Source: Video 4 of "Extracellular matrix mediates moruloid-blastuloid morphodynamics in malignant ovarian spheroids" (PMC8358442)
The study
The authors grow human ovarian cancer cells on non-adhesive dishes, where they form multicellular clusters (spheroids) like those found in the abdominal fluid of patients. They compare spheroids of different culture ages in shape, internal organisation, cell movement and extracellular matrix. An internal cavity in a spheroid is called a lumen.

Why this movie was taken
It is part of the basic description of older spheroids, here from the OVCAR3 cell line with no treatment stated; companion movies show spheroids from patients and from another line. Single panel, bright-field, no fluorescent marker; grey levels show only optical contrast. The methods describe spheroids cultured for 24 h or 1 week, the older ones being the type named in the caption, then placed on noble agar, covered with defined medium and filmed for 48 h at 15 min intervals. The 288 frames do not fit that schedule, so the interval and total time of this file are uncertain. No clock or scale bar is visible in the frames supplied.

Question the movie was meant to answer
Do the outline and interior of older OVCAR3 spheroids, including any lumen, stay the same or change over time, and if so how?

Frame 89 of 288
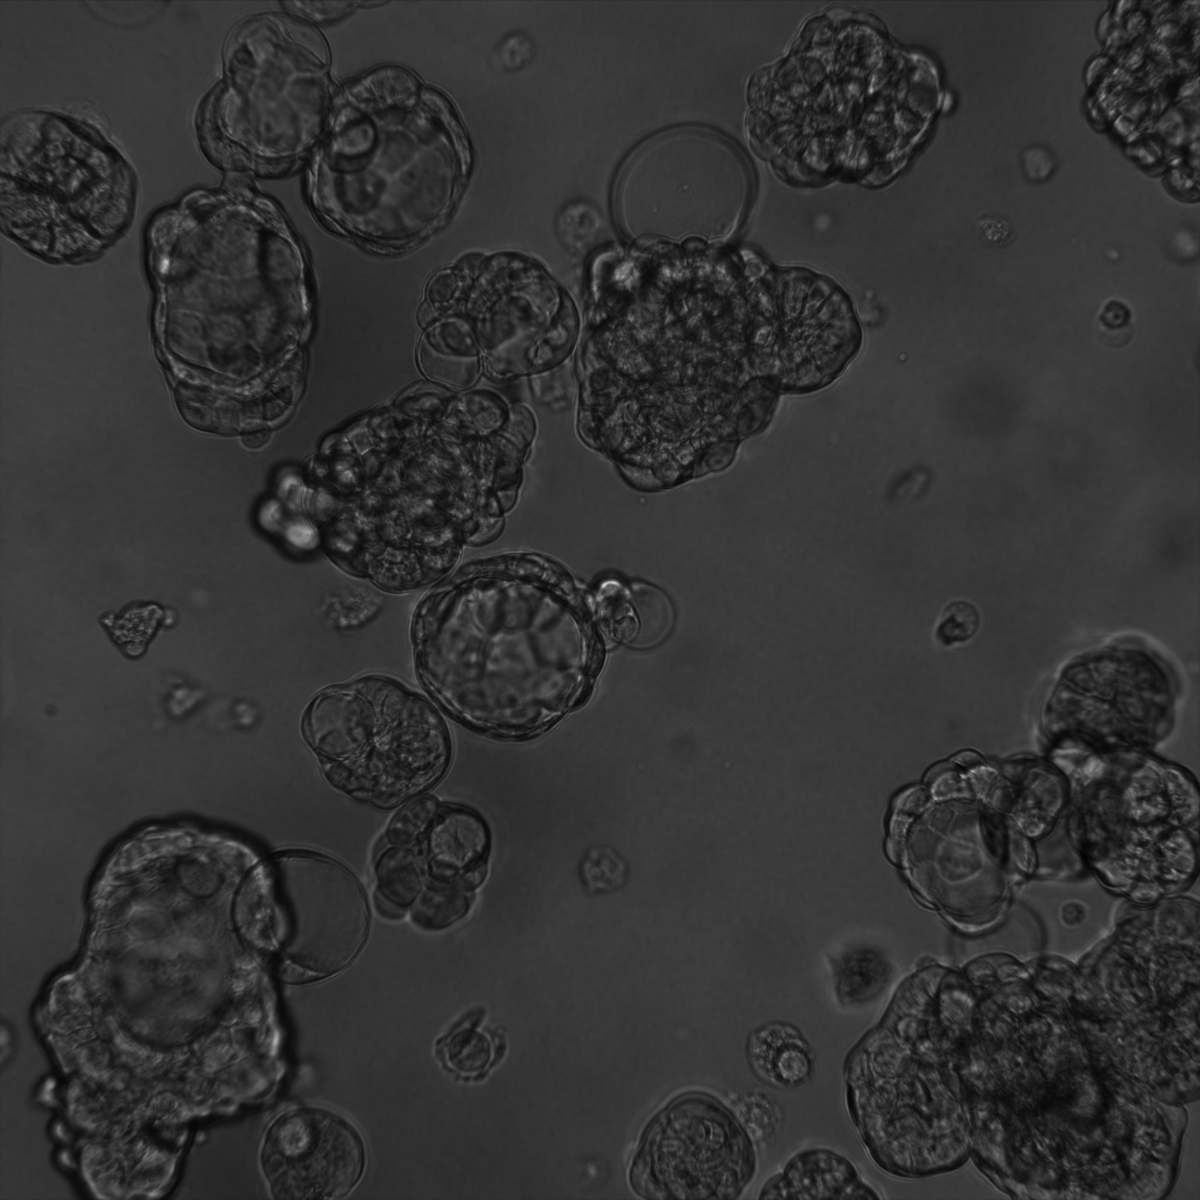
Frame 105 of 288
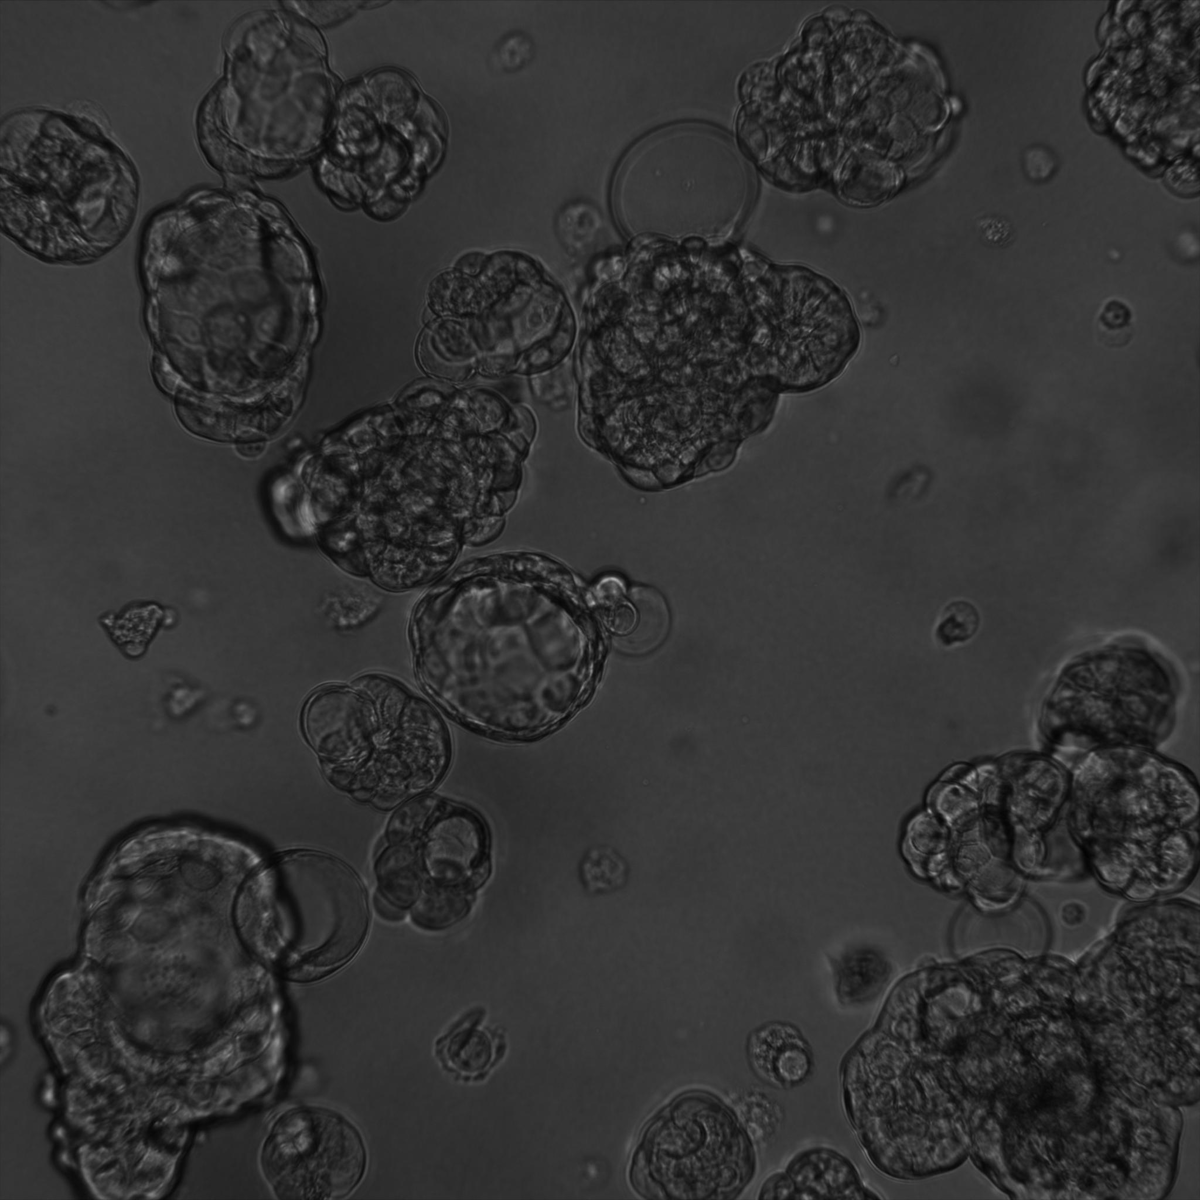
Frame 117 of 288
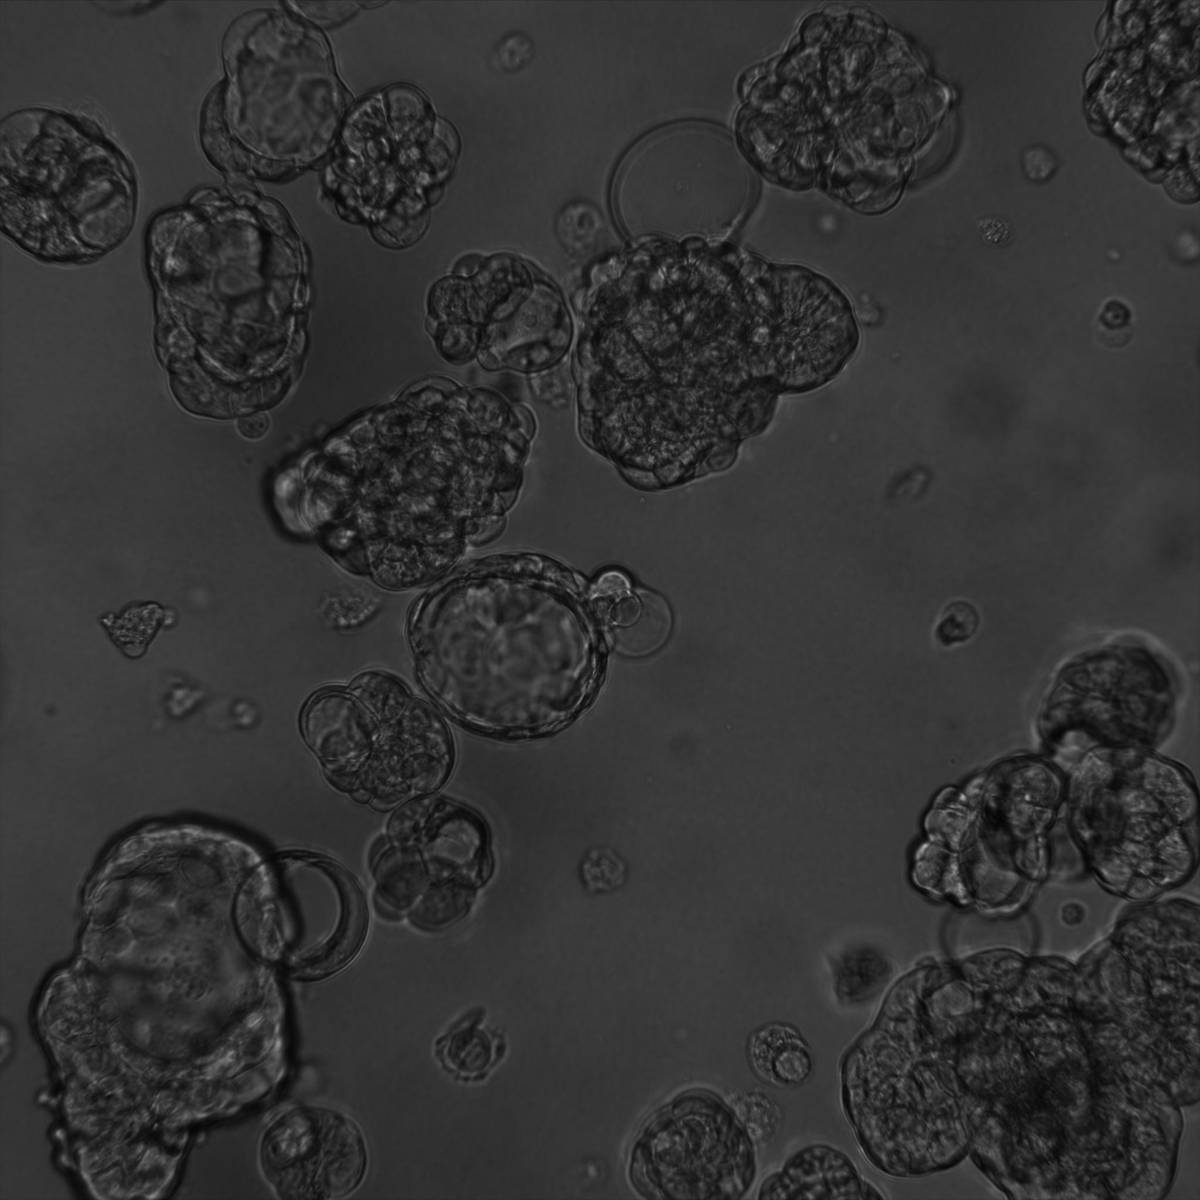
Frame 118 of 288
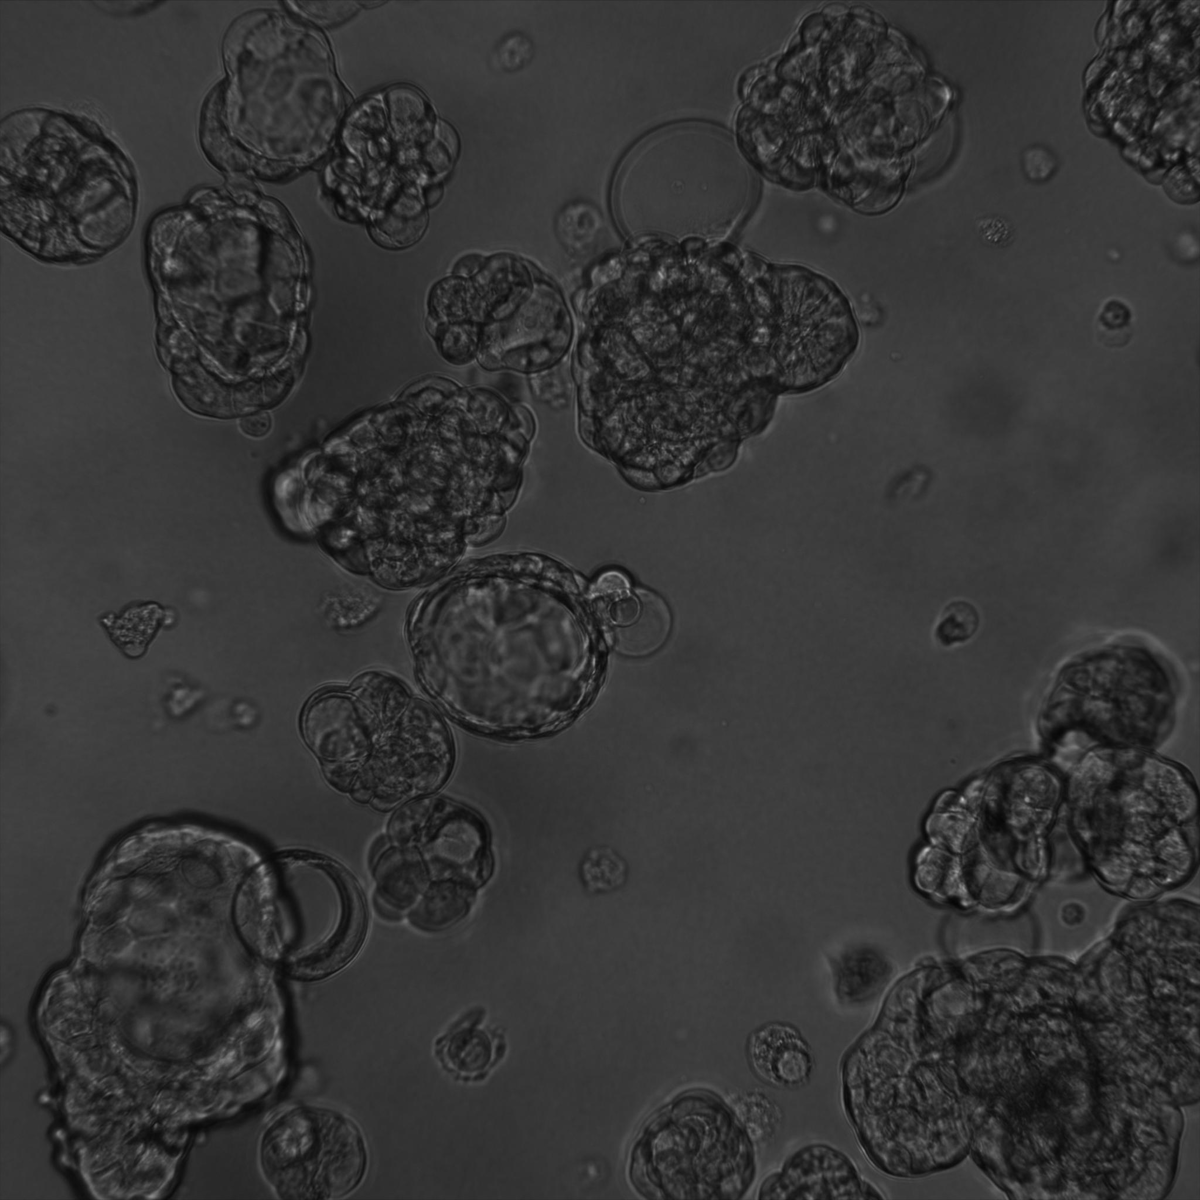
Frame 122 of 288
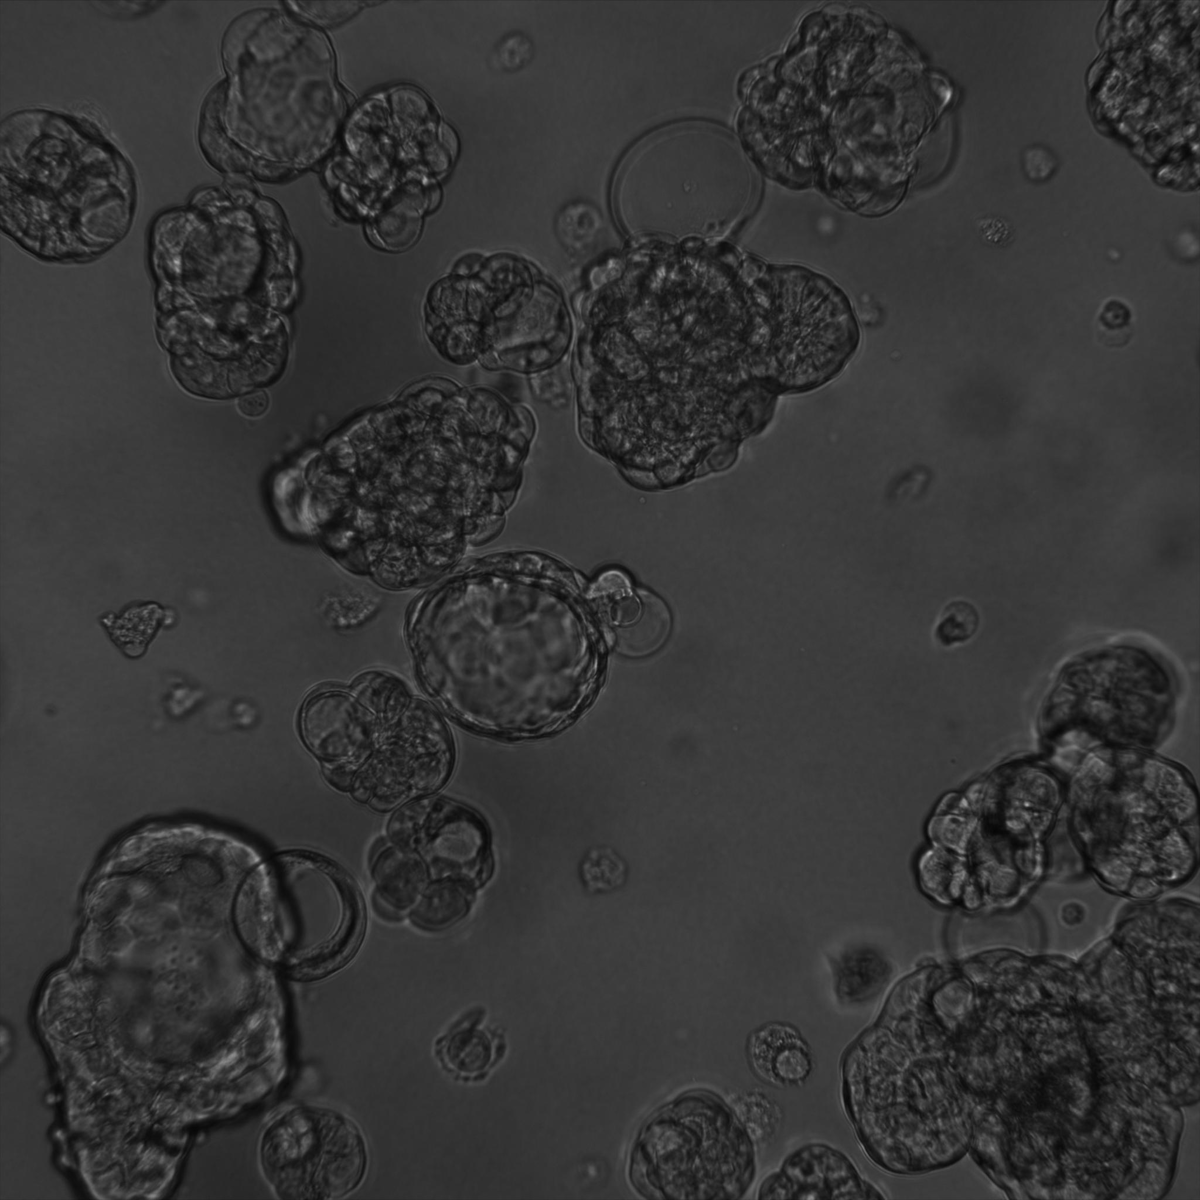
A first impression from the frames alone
An inner clear space shrinks, grows and disappears from view repeatedly inside a nearly constant outer sphere. Seen: a crescent thickens around frames 105-140 to leave a small round clear space. The space widens by 180, granular material fills the view around 205-230, and a sharply bounded ring returns by 271, shrinks by 279 and partly enlarges by 287-288. The outer outline changes little. Inference: fluid is exchanged between two nested compartments, such as a giant vacuole and its cytoplasm, at roughly constant total volume. This differs from whole-spheroid cycles, where the outline shrinks. Contractile-vacuole-like exchange would be unexpected in a carcinoma cell, but tilt of a cap-shaped cell could imitate part of it.

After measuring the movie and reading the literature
A cavity shrinks twice inside one steady sphere
In one small thin-walled sphere beside an ovarian cancer cluster, the clear inner space narrows twice to a small round hole while the visible outer wall changes far less; this is most simply a tiny version of the lumen opening and closing that the authors describe, but where the fluid goes was not tested.

What could not be tested comes first: one focal plane gives no volume, and no membrane dye, coat stain or tracer was used. Where the fluid goes is therefore unknown.

A small, thin-walled sphere lies against the large lower cluster. At first it is almost all clear space with a thin rim and a cap of cell material. From about frame 103 the rim thickens and the clear space becomes a small dark-edged circle; after about 156 it opens again. A second, faster shrinkage runs from about 262 to 281, then partial reopening.

The contrast is real in this one sphere, in 2 of 2 shrinkages. The inner radius falls from 44 px at frame 125 to 17-21 px at 143-157, and from 39.5 px at 267 to 17.5 px at 281. The outer radius stays mostly within 61-71 px. It drops about 10% in the first shrinkage, to 60.7 px with a distorted outline, and does not drop in the second. So a fully held outline counts in 1 of 2. One debris patch stays sharp and in place; two others moved or registered poorly.

One part of the first description needs correcting. At 205-230 the space need not have vanished: a flattened cell with nucleus, nucleolus and granules lies across the view while the rim remains thin and double.

Lens-like bodies at 130-164 suggest more than one cell, though only one nucleus is clear at a time. The simplest reading is a miniature blastuloid whose cells flatten when the lumen is full and thicken when it empties. The source paper reports fluctuating lumens in this movie and shows a large spheroid. The nearest later paper reports lumen collapse and recovery, loss of luminal fluorescein, and squamous-to-columnar change beneath a coat (PMC12590526). What is left as new is a small sphere with little outline change. A stiff coat or flattening in depth could explain that; neither was imaged.

Exchange between a giant vacuole and cytoplasm at constant volume is not excluded, but the first shrinkage speaks against it, as does the dilution implied if the surroundings fill about 97% of a sphere. A cell layer moving over a fixed sphere remains a serious rival, since the nucleus and the circle both travel.

Of four small hollow spheres viewed closely, two show the pattern: this one and, by eye, one in Video 3. A second sphere here and one in Video 5 do not. The finding is a clear but small case of a known kind.

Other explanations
1. Cell spreading or turning: the circle is the edge of an opening in a moving cell layer on a fixed sphere, or a tilting cap. About 25%. For: nucleus and granules travel across the face at 199-261, the circle's centre moves by tens of pixels, and one plane gives no volume. Against: a smooth closed dark edge shrinks steadily twice, and the rim thickens over a wide arc at 107-126.
2. Giant vacuole in one cell exchanging water with its cytoplasm at constant total volume (first reader). About 10%. For: outer radius does not fall in 1 of 2 shrinkages; one nucleus seen at a time. Against: it falls about 10% in the other; lens-like bodies suggest more than one cell; the surrounding material would have to fill about 97% of a sphere, a very large dilution.
3. Two overlapping spheres. About 5%. Against: the inner edge moves and resizes within the outer wall while cell material fills the gap.
4. Focus, drift or file artefact. About 3%. Against: the steady debris patch C.

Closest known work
Nearest: PMC12590526 (opened in passages): OVCAR-3 blastuloid lumens collapse and recover over hours; inner-to-outer diameter ratio plotted; fluorescein loss; cells go squamous to columnar under an ECM coat. Same line and cycle. Left as new: only that in one small sphere the outline changes little.
PMC8358442 (source, opened in passages): same movie, lumen fluctuation in general; no fixed-outline sphere in the passages read.
PMC11542918 (opened in passages): a giant vacuole forms in detached MCF-10A cells after latrunculin B and breaks up on re-attachment; drug-induced, and no repeated swelling and shrinking in the passages read.
Abstract openings only, not opened: PMC9944300 (giant vacuoles in Schlemm's canal cells), PMC12238380 (lumen dynamics in MDCK cysts and pancreatic spheres), PMC13369021 (cell-lumen pump-leak model, theory).

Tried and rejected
Grid-search outer circle (centre hit the search limit) and global inner circle fit (jumped to the outer wall): discarded. Inner tracker values for 171-187 discarded. A second hollow sphere in the main movie kept a wide clear interior with rim changes and no comparable shrinkage: 1 of 2 there. A small neighbouring cluster had a cavity enlarging with a bulging outline, a different pattern. Whole spheroids at upper left collapse with their outlines. No period in hours is given because the frame interval is uncertain. An earlier draft of this report named a paper id that no search had returned; it is removed. Automatic measurement of the V3 sphere was not run because the call budget was used.

